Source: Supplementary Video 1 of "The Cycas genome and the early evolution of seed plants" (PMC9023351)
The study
The authors sequence and assemble the genome of the cycad Cycas panzhihuaensis and compare its genes with those of other land plants, to study the evolution of seed plant traits such as seeds, pollen, pollen tubes and sperm. One part compares genes for building flagella among plant groups.

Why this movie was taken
It accompanies the section on pollen, pollen tube and sperm, as a direct view of a living Cycas sperm. The single large oval body in the frames is taken to be this sperm. The species is not given; the video was provided by a colleague, T. Takaso. No treatment, stain or fluorescent marker is mentioned; the picture looks like ordinary transmitted light microscopy, so colours and grey levels do not report any molecule. There is one panel, with no labels, clock or scale bar. Frame interval, playback speed and magnification are not stated. The file has 996 frames.

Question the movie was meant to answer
How does a living Cycas sperm behave, and what can be seen at its surface?

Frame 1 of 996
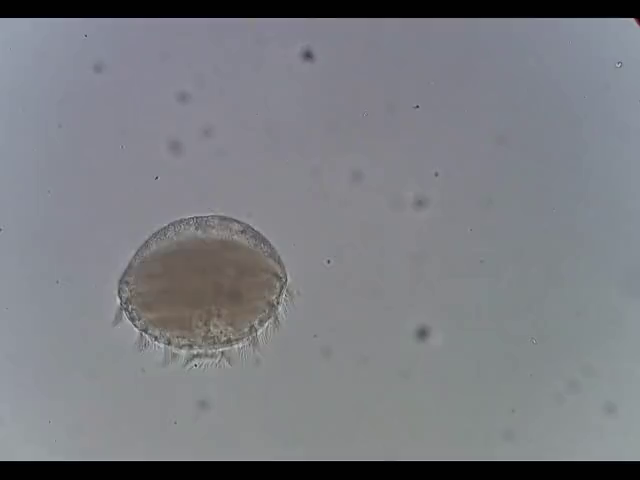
A free-swimming Cycas sperm lies in fluid, a single cell built to carry a nucleus to the egg under flagellar power. In cycads generally, the pollen tube mainly feeds on ovule tissue, then bursts to release sperm into fluid above the egg. Each sperm is among the largest known, with thousands of flagella on a spiral band coiled around its front half. Their basal bodies come from an organelle called the blepharoplast, and dynein sliding the axonemal microtubules bends each flagellum. Most seed plants have lost this machinery, which is why the study compares flagellar genes; the movie asks how the living cell uses it.

Here the cell looks intact, with a smooth, continuous outline. Flagella fringe only one half, standing out in separate tufts along the margin, as expected where successive turns of the spiral band are seen edge-on; this half is therefore probably the front. The opposite dome is bare, with a thicker cap of granular cytoplasm. The large, dense interior is probably mostly nucleus, wrapped in a thin cytoplasmic layer, though without a stain this rests on known cycad anatomy. The flagella extend at varied angles, consistent with beating, but one frame cannot show whether they beat or whether the cell is swimming.

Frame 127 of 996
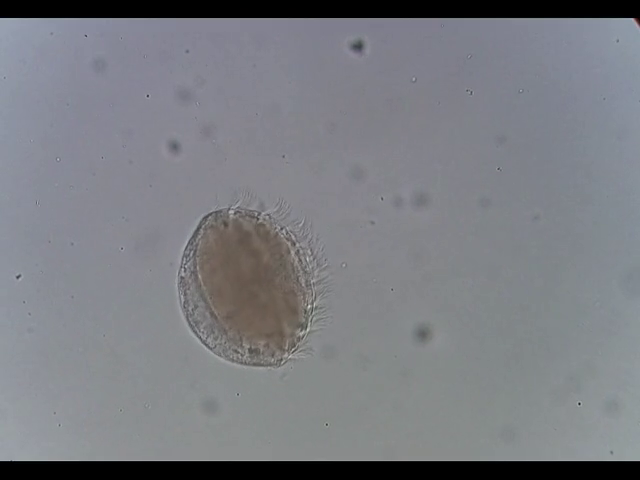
The sperm is swimming and steering: its flagellated pole swings through a little more than a quarter turn, ending on the far flank from the thick posterior cytoplasm. At first the cell advances slowly, partly toward the side its flagella face. Then, as the front passes through side view near the end, it darts back the other way at roughly five times its usual pace. Free particles keep drifting sideways without speeding up, so this burst is its own swimming. The path lies about 45 degrees to the side of the front–rear axis, so it travels obliquely, flagellated side leading; that still supports the flagellated half being the front.

During the turn the cell also tips its front toward the viewer, exposing nested arcs around a granular patch at the apex. These are probably turns of the spiral flagellar band, which explains the separate tufts in profile. By the end they are hidden again and the fringe looks more continuous. The changing curves of the flagella are consistent with beating, and uneven thrust around the spiral probably drives the turn. The outline change is probably mainly this rotation rather than the cell deforming.

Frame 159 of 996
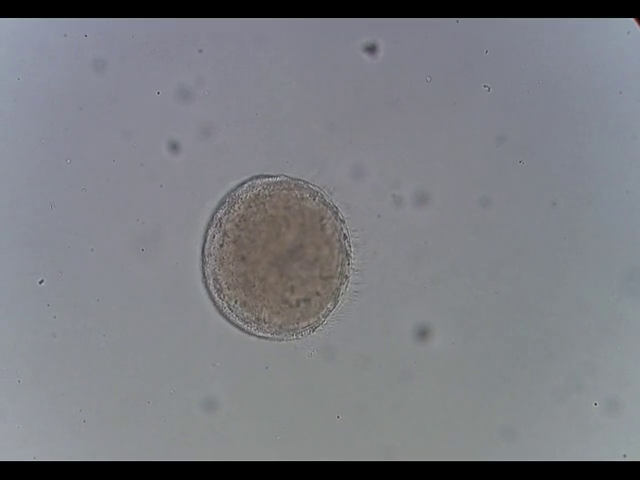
The sperm is tipping its front–rear axis out of the side view and toward the line of sight, so we begin to see it end-on. That axis is the cell's shorter one: the body is slightly flattened from front to rear, so the thick posterior crescent shrinks to a narrow rim and the oval outline becomes nearly circular as it turns. The flagellar fringe shortens but stays on the same flank. These linked changes fit rotation better than swelling. Fine granules now overlie the dense interior and no nested spiral turns appear, so the bare rear dome probably faces us while the front points down and away; focus leaves this uncertain. The granules are probably organelles or stores in the posterior cytoplasm.

The turn is fastest early and then eases. The cell keeps moving, partly toward its flagellated flank; nearby particles share some of that sideways drift, but its other component exceeds theirs, consistent with self-propulsion. Movement across the field slows as the cell tilts, perhaps because more of its thrust is now directed in depth.

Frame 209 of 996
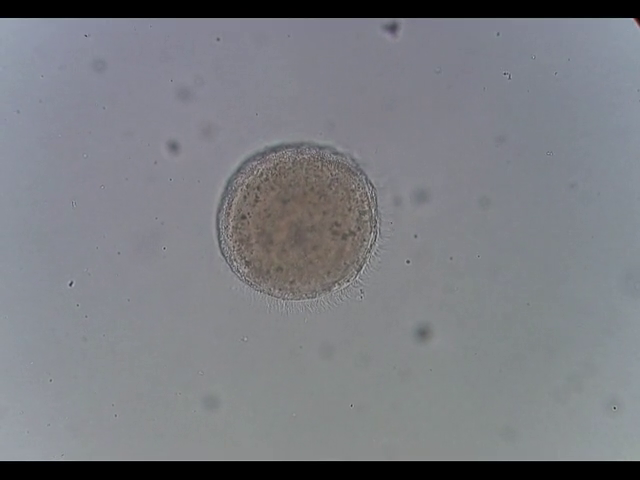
The sperm now appears almost end-on and is still tilting, its hidden front sweeping across the far side while the body rolls only modestly. The granules over the interior shift together toward the upper margin, as a near surface would if the whole cell were tipping, and they turn by only about 12 degrees around the line of sight. A cluster of dark granules on the right moves farthest because both motions add up there. The flagellar fringe comes out from one flank and extends around to the lower margin, as expected if the far-side front is swinging that way, and the outline becomes nearly circular.

Sharper granules and the absence of nested turns still favour the bare rear dome facing us. Small lobes along the upper margin may be spiral turns or surface folds in profile.

The cell shifts mainly away from the newly fringed margin, farther than many drifting particles, so its sideways travel is no longer clearly flagella-first. Off-axis thrust and flow could both contribute.

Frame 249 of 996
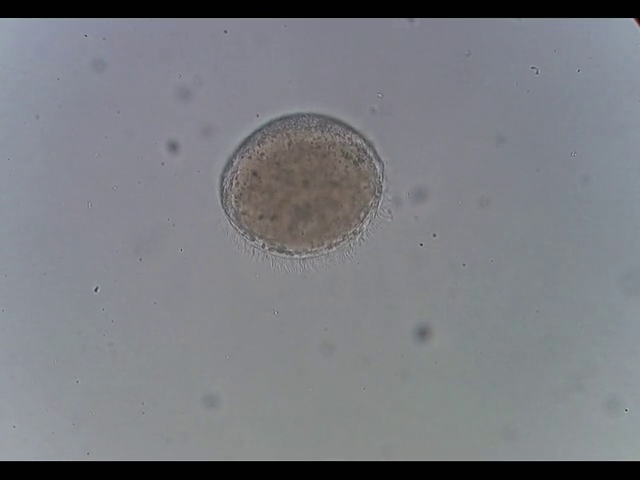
The sperm is swinging its front–rear axis back toward the side view. The granular posterior cytoplasm thickens again into a crescent beneath the smooth upper dome, the near-circular outline flattens into an oval, and flagella now fringe the opposite margin on both sides. Sharp granules on both flanks move toward the emerging dome, as expected if the rear surface was facing us, which supports the earlier reading. The right-hand cluster moves farther, so some rolling also continues, by somewhat under 20 degrees. The tilt is gradual, with the crescent clearest at the end.

The earlier lobes give way to a smooth dome and a small shoulder near the upper end of the right-hand fringe, probably the rear limit of the flagellar band in profile. Flagella keep changing their curves, consistent with beating.

The cell shifts mostly dome-first, farther in that direction than many drifting particles. That weakens a simple flagella-first rule; off-axis thrust during turning, flow or a changed beat direction could explain it.

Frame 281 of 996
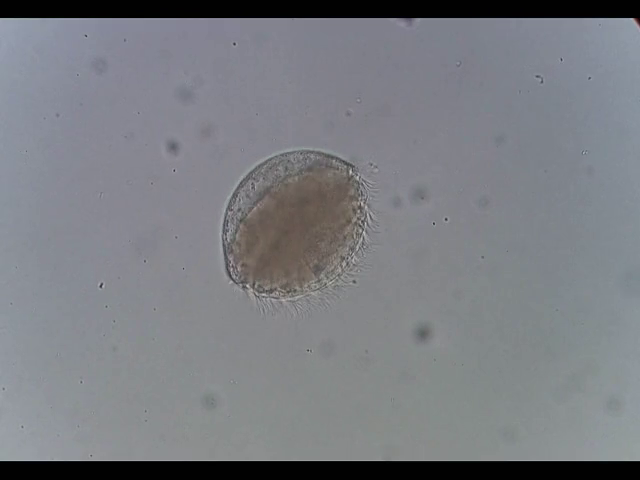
The sperm completes most of its swing into side view and reverses from dome-first to obliquely flagella-first travel. Its posterior crescent widens and shifts to the upper left flank, while the granules over the dense interior fade from view, as expected if the rear face is turning to the edge. After a last small dome-first shift, both the turn and the advance begin gently and quicken into a second burst, about three times the usual pace. It starts before the exact side view is reached. Two particles beside the flagellated flank move the opposite way and distant ones do not speed up, so carriage by flow is unlikely. The path still lies 30 to 45 degrees off the cell's axis, as in the first burst. Slow dome-first travel while end-on followed by a fast oblique run may thus be two phases of one course.

Shoulders now mark both ends of the flagellated margin, strengthening the reading that they are the band's rear limit. Between them, the flagella separate into tufts with changing curves, probably spiral turns seen edge-on. The dense interior lies off-centre toward this half, leaving most of the clear granular cytoplasm behind it.

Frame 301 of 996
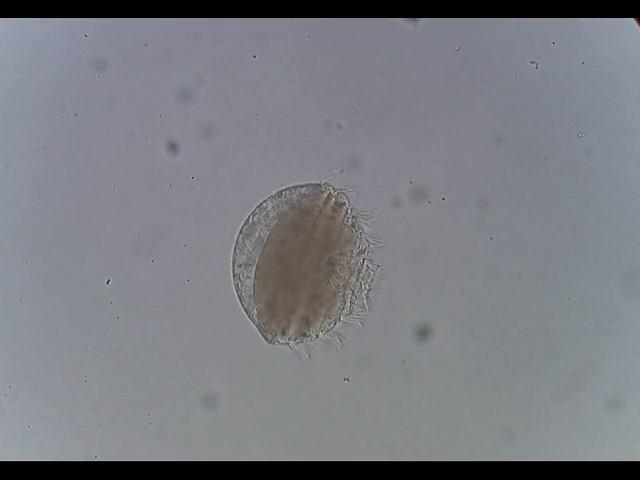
The sperm keeps turning in the plane of view, pivoting until its flagellated front faces right where it had faced obliquely down. It also probably rolls or tilts further into a true side view. The granular patch near the front slides to the edge as the dense interior narrows, gains a sharp rear boundary and shows pale streaks across the cell's axis. The patch is probably the apex seen earlier, and the streaks, like the stepped front margin with its separate tufts, are probably successive spiral turns, giving the clearest profile of the band so far.

Travel is fastest early, then slows while turning continues. The path swings round together with the body, from straight down toward the lower right, and so keeps a nearly constant angle of about 45 degrees to the front–rear axis. The cell is therefore still swimming obliquely front-first, as if sideways thrust were built into how its band pushes. Particles near the front move up and one below moves down and right, showing uneven flow that beating and turning may partly drive. The lower shoulder grows more pointed; the new view probably explains this, though slight deformation is possible.

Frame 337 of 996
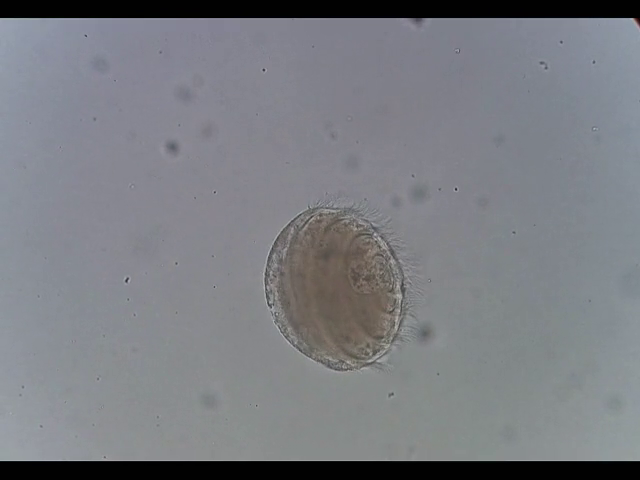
The sperm keeps pivoting the same way, its front passing from right to slightly upward, while it tips that front toward the viewer. The granular apex patch slides inward and rounds out, the posterior crescent narrows, and the pale streaks open into curved arcs nested around the patch. Streaks that become arcs as the view changes are what a coiled band on the surface would give, so this strengthens their reading as turns of the flagellar spiral; one spiral cannot be told from separate rings here. The separate tufts merge into a finer, more even fringe, as expected when the turns no longer line up edge-on. The pointed lower shoulder rounds off with the tilt, favouring viewing angle over deformation.

Downward travel fades as rightward travel quickens, so the path keeps turning with the body and comes closer to the direction the front faces, from about 45 to about 25 degrees off it. A cell this small barely coasts in water, so its path should follow the thrust of the moment. Nearby particles also drift right, one below farther than the cell, so flow contributes.

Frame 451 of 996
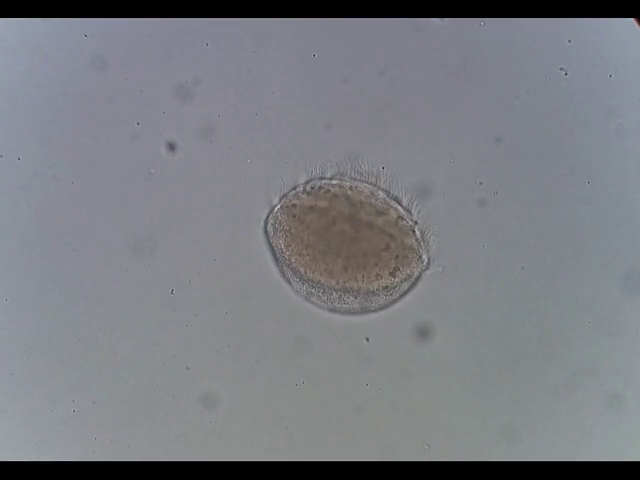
The sperm swings its front upward while showing it to the viewer, then tips it away and darts off obliquely front-first. The granular apex patch rounds out within closely nested turns, then moves to the upper margin. The inner turns appear to wind into the patch with wider turns outside, favouring one coil over separate rings, though no turn can be traced without a break. Rows of dark granules, probably organelles, lie between the outer turns.

As the front passes through side view the turns flatten into streaks and the tufts stand apart in profile. Then the posterior crescent and fine granules over the interior show that the rear dome now partly faces us. Pointed shoulders return at the ends of the fringe, again favouring viewing angle over deformation.

The slow rightward drift turns slightly downward, then gives way, once the front points up, to a third burst of travel up and left at over three times the usual pace, some 40 degrees to the side of the front. Distant particles keep drifting right, so flagellar thrust probably drives this reversal; a particle behind the dome follows, probably drawn along in the cell's wake.

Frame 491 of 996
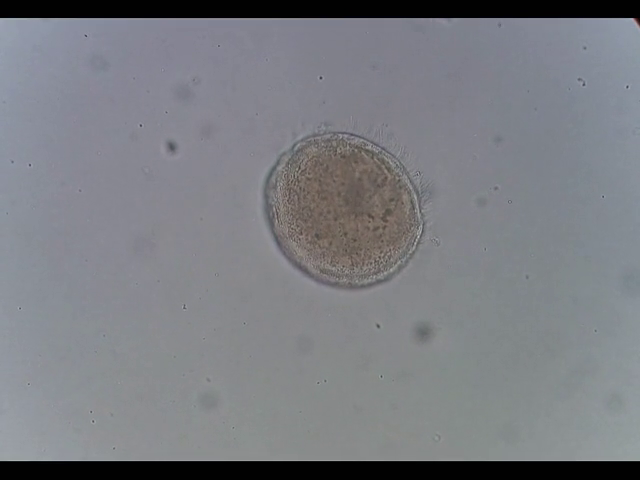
The sperm tips its front farther down and away while still moving obliquely front-first, bringing its rear dome almost fully toward us. The oval outline rounds up, the posterior crescent thins to a rim, the fringe shortens and fine granules sharpen over the interior. A blurred dark patch appears inward from the front margin and shifts slightly toward the centre, while sharp granules on the right flank move the other way, toward the front. Opposite motions fit near and far surfaces of one turning body, so the patch is probably the apex region seen through the cell; a nuclear structure is also possible. This strengthens the earlier reading of the granular, end-on face as the rear.

Upward travel is quickest early, then eases, probably because more thrust points in depth; leftward travel largely stops. Particles ahead of it move down or to the left and those on its right flank move right, against or away from its advance, supporting self-propulsion, while the one behind the dome still follows upward, again suggesting a wake.

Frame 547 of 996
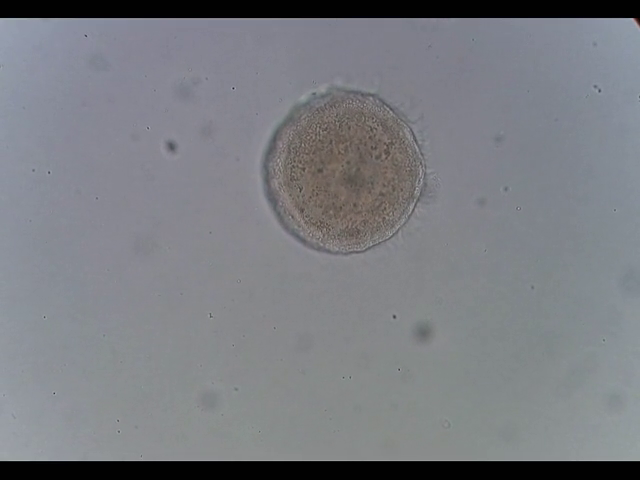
The sperm completes its turn to end-on, with its rear dome facing us and its front pointing almost directly away in depth. The outline becomes nearly circular and the posterior rim evens out as the blurred dark patch moves across to the centre, then slightly past it. Granules on the right flank move the opposite way, by a similar amount. That fits far and near surfaces of one tilting body better than simple spin in the plane, so it supports the patch being the apex seen through the cell, though a central nuclear structure is not excluded.

The fringe shortens above and now reaches down the right flank, while small lobes sharpen along the upper left margin as in the earlier end-on view; they may again be spiral turns in profile.

Upward travel slows during the tilt, then quickens near the end although the cell remains end-on, so tilt alone does not set its speed. Most particles drift right and many also down, while the cell holds its sideways position, so it is still propelling itself. Particles behind it move right and up, suggesting its wake.

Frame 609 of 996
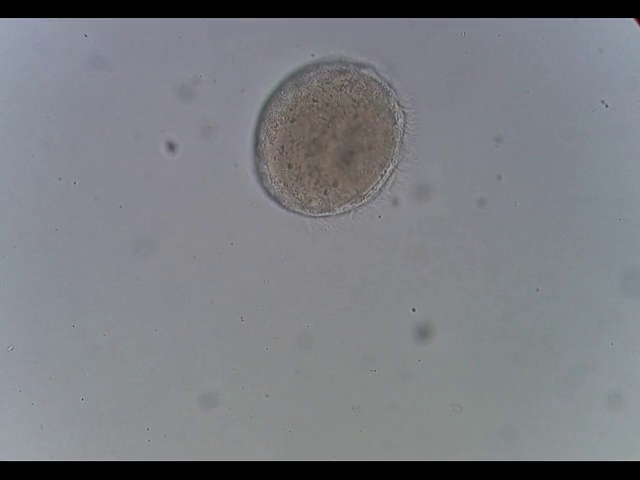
The sperm is tipping out of its end-on pose, its hidden front swinging toward the lower right. The blurred dark patch shifts the same way, toward the margin where flagella now fringe the right flank and underside, which again fits an apex region seen through the cell. The outline flattens into an oval, and the upper-left lobes give way to a smooth dome as a shoulder forms at the upper end of the fringe, much as in the earlier return from end-on. Neighbouring flagella curve alike in comb-like rows, consistent with coordinated beating, though no wave can be followed.

The cell moves up steadily and left mostly late, so it is again travelling dome-first while most particles drift right; flow is therefore unlikely to carry it left. Uneven beating around the spiral, or drag from a nearby surface, could explain the direction. It remains slow throughout, as in the earlier end-on pose.

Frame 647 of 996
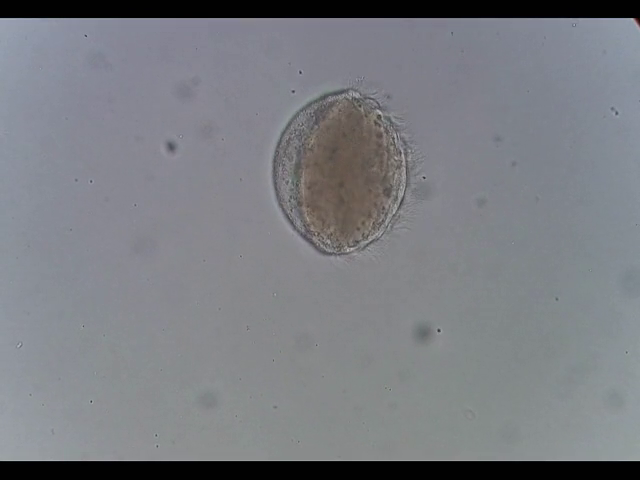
The sperm comes out of its end-on pose into side view, reversing from dome-first to oblique, front-leading travel. Early on it still edges left and slightly up; it then moves right and down in a fourth burst, about three times its usual pace, as the turn quickens. Distant particles do not speed up with it, so flow cannot explain the reversal. The front now faces right while the path runs about 40 degrees below it, the same slant as in the earlier run out of the end-on pose.

The blurred patch shifts to the flagellated margin and fades there as the dense interior narrows and gains a clear rear edge. This favours an apex region over a central nuclear structure. The posterior crescent widens, while tufts separate along a stepped front margin with dark granules just inside, again fitting edge-on spiral turns and organelles between them.

The sequence closely resembles the earlier exit from end-on, including the slow dome-first phase before the burst. The sperm may therefore be repeating a looping or helical course set by lasting thrust asymmetry around the spiral, although two similar turns cannot establish a cycle and a nearby surface could contribute.

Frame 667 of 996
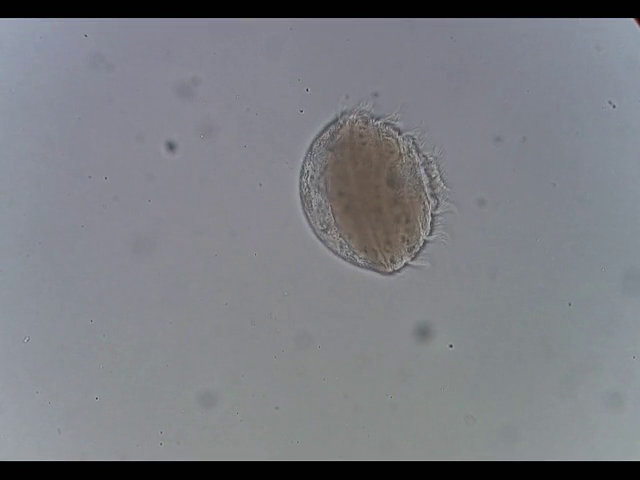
The sperm swings its front through true side view and begins tipping it toward the viewer, while the body also pivots so the front faces right and slightly up. The dense interior narrows and the posterior crescent is broadest midway; then the crescent thins and a granular patch moves inward from the front margin, probably the apex crossing from the far to the near face. A sharp dark spot, perhaps a separate inclusion, moves inward just behind it. As the profile sharpens, streaks cross the cell's axis and later bow, and flagella bunch into tufts along a stepped margin, again fitting spiral turns seen edge-on, then obliquely.

The sperm travels steadily right and down to the end of this stretch, well beyond most particles, slowing only a little from the burst just before. Its path again turns with the body and stays about 40 degrees below the direction the front faces. Particles above follow it down, while several behind its dome move right, suggesting flow it stirs itself.

The same order of poses followed the earlier side view, which strengthens the idea of a looping or helical course, probably from persistent uneven thrust, though a regular period remains unproven.

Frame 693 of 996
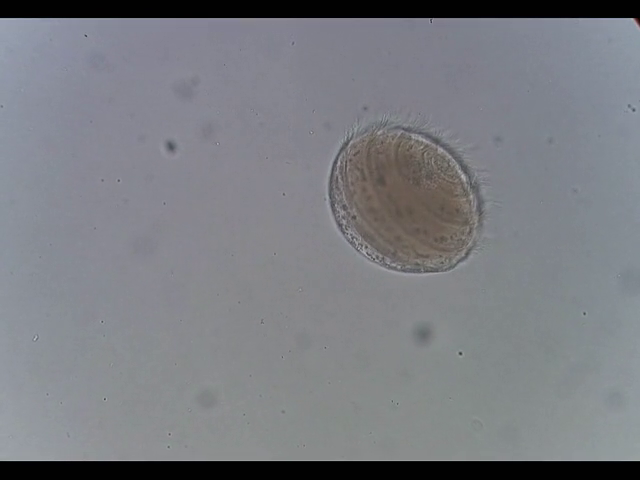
The sperm keeps tipping its front toward the viewer while pivoting it toward the upper right. The granular apex patch moves inward from the flagellated margin and rounds out. Straight streaks open into arcs around it, the posterior crescent thins, the pointed lower shoulder softens, and separate tufts merge into a finer fringe, all as in the earlier turn out of side view. This strengthens the viewing-angle explanation and the case for a repeated looping or helical course.

The dark spot shifts rearward relative to the cell and pulls away from the apex patch, so it is probably an organelle or inclusion on the near side rather than part of the apex.

Rightward travel stays steady while the downward part dies out, so the path keeps turning with the body, still some 35 to 40 degrees off the direction the front faces. The cell outpaces particles drifting right. One beside the upper fringe moves down and left instead, consistent with flagella sweeping fluid rearward, although beating direction is not resolved.

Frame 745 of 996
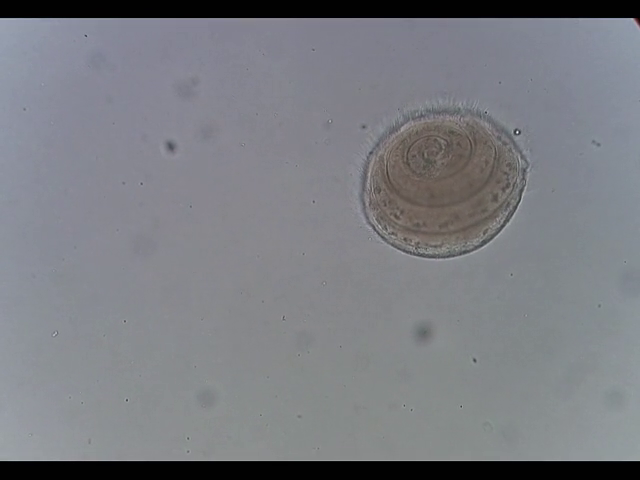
The sperm pivots its front from upper right to almost straight up while tipping it farther toward us, repeating the pose that preceded its earlier upward run. The granular apex patch moves inward and the arcs round into nested turns. The innermost visibly curls into the patch and spacing widens rearward, the strongest evidence so far for one coil, although its full path cannot be traced. Dark granules, probably organelles, line the gaps between outer turns, and flagella form a short, even fringe.

The dark spot slides to the left flank and disappears there, supporting a near-side inclusion carried by body rotation. A small pale lobe on the right margin moves the same way round as the body, so it is probably attached: perhaps the band's rear shoulder in profile, or a surface bleb. A round, refractile particle also comes into focus just outside the upper right fringe and stays close to it.

The cell moves right and up at first, then slows until it goes little faster than the rightward-drifting particles. Near the end the upward part stops and it quickens to the right, sliding sideways with its front up, perhaps because more thrust points in depth.

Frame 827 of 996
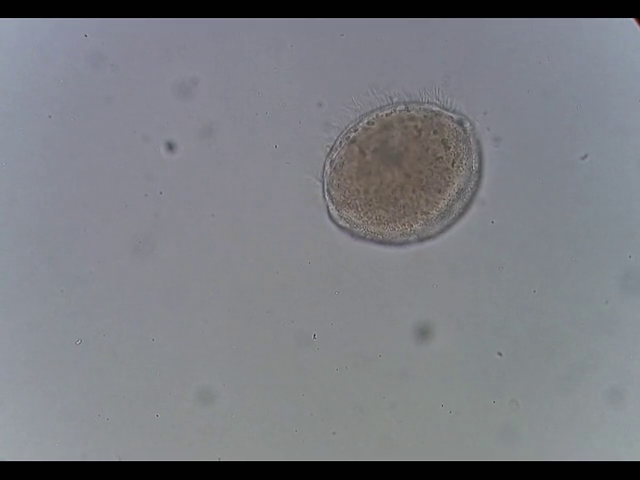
The sperm swings its front from facing us, through the upper-left flank, to the far side, and reverses from a slow rightward slide to a burst of leftward travel at more than four times its usual pace. The granular apex patch first slides gradually to the left margin while its turns flatten into narrow arcs. The turn then quickens: the turns give way to faint streaks, the posterior crescent broadens and the tufts stand apart in profile, before the bare, finely granular rear dome rolls into view. A blurred dark patch then moves inward from the flagellated margin, as expected if the apex has passed to the far face, though an internal structure remains possible.

The burst coincides with this fast tilt and runs left and slightly down, some 40 degrees to the side of the front, before drifting left and up. Distant particles keep drifting right, so flagellar thrust probably drives it. A dark particle outside the rear shoulder is drawn along and comes to lie against it, again suggesting a wake.

This repeats the sequence that led to the earlier upward-left run, strengthening the case for a looping or helical course, probably set by uneven thrust around the spiral; the period is unmeasured.

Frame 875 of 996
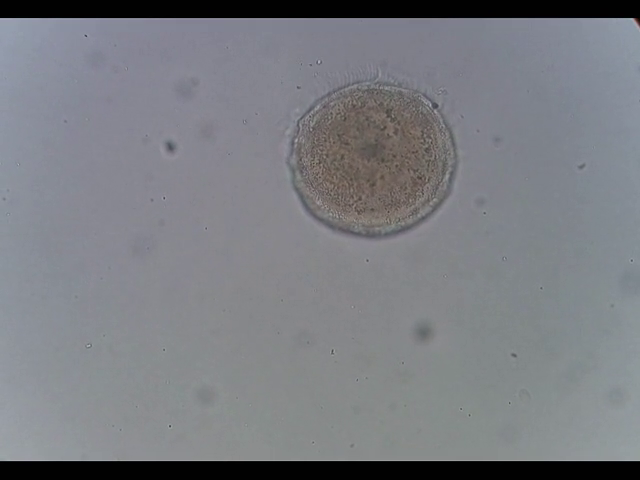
The sperm continues its tilt into the end-on pose, turning its rear dome toward us and its front away in depth. The posterior crescent thins to a more even rim and the oval outline rounds up, while the flagellar fringe shortens. The blurred patch drifts right and down to near the centre as a cluster of sharp granules moves left over the upper right interior. Opposite motions again fit far and near sides of one turning body, so the patch is probably the apex region seen through the cell. Small lobes sharpen on the left margin, as in earlier end-on views, probably spiral turns in profile.

The dark spot at the upper-right shoulder is the outside particle that was drawn there. It stays against the cell as the body tilts and sharpens at the very edge, so it is held near the surface by local flow or by sticking.

Leftward travel is steady before slowing near the end, while upward travel pauses late and then resumes. Many particles drift right and down, so the cell is still propelling itself. The pose sequence repeats, but leftward motion lasts longer than on the earlier approach, so any looping course is not exact.

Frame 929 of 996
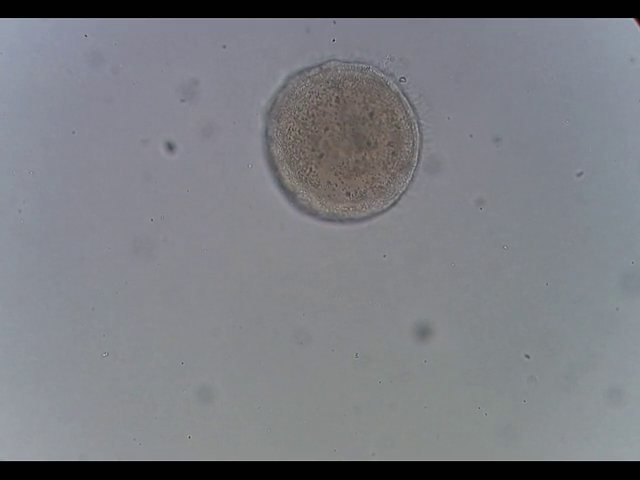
The sperm passes through the end-on pose and starts to leave it, its hidden front swinging toward the right flank. The blurred apex patch crosses from the centre toward that flank while sharp granules on the upper right interior shift left, again as expected for far and near sides of one tilting body. The flagellar fringe shrinks above and appears along the upper right flank, and the left margin loses most of its lobes, as it did when the cell left this pose before.

The cell moves steadily left and up, increasingly away from the newly fringed flank, while most particles drift right and many slightly down. Flow therefore cannot explain this third return of roughly dome-first travel during the exit, which strengthens the case for persistent uneven thrust setting a looping course.

The particle at the shoulder becomes ring-like as a gap opens between it and the cell, yet it keeps pace with the body, so fluid near the surface is probably carrying it along.

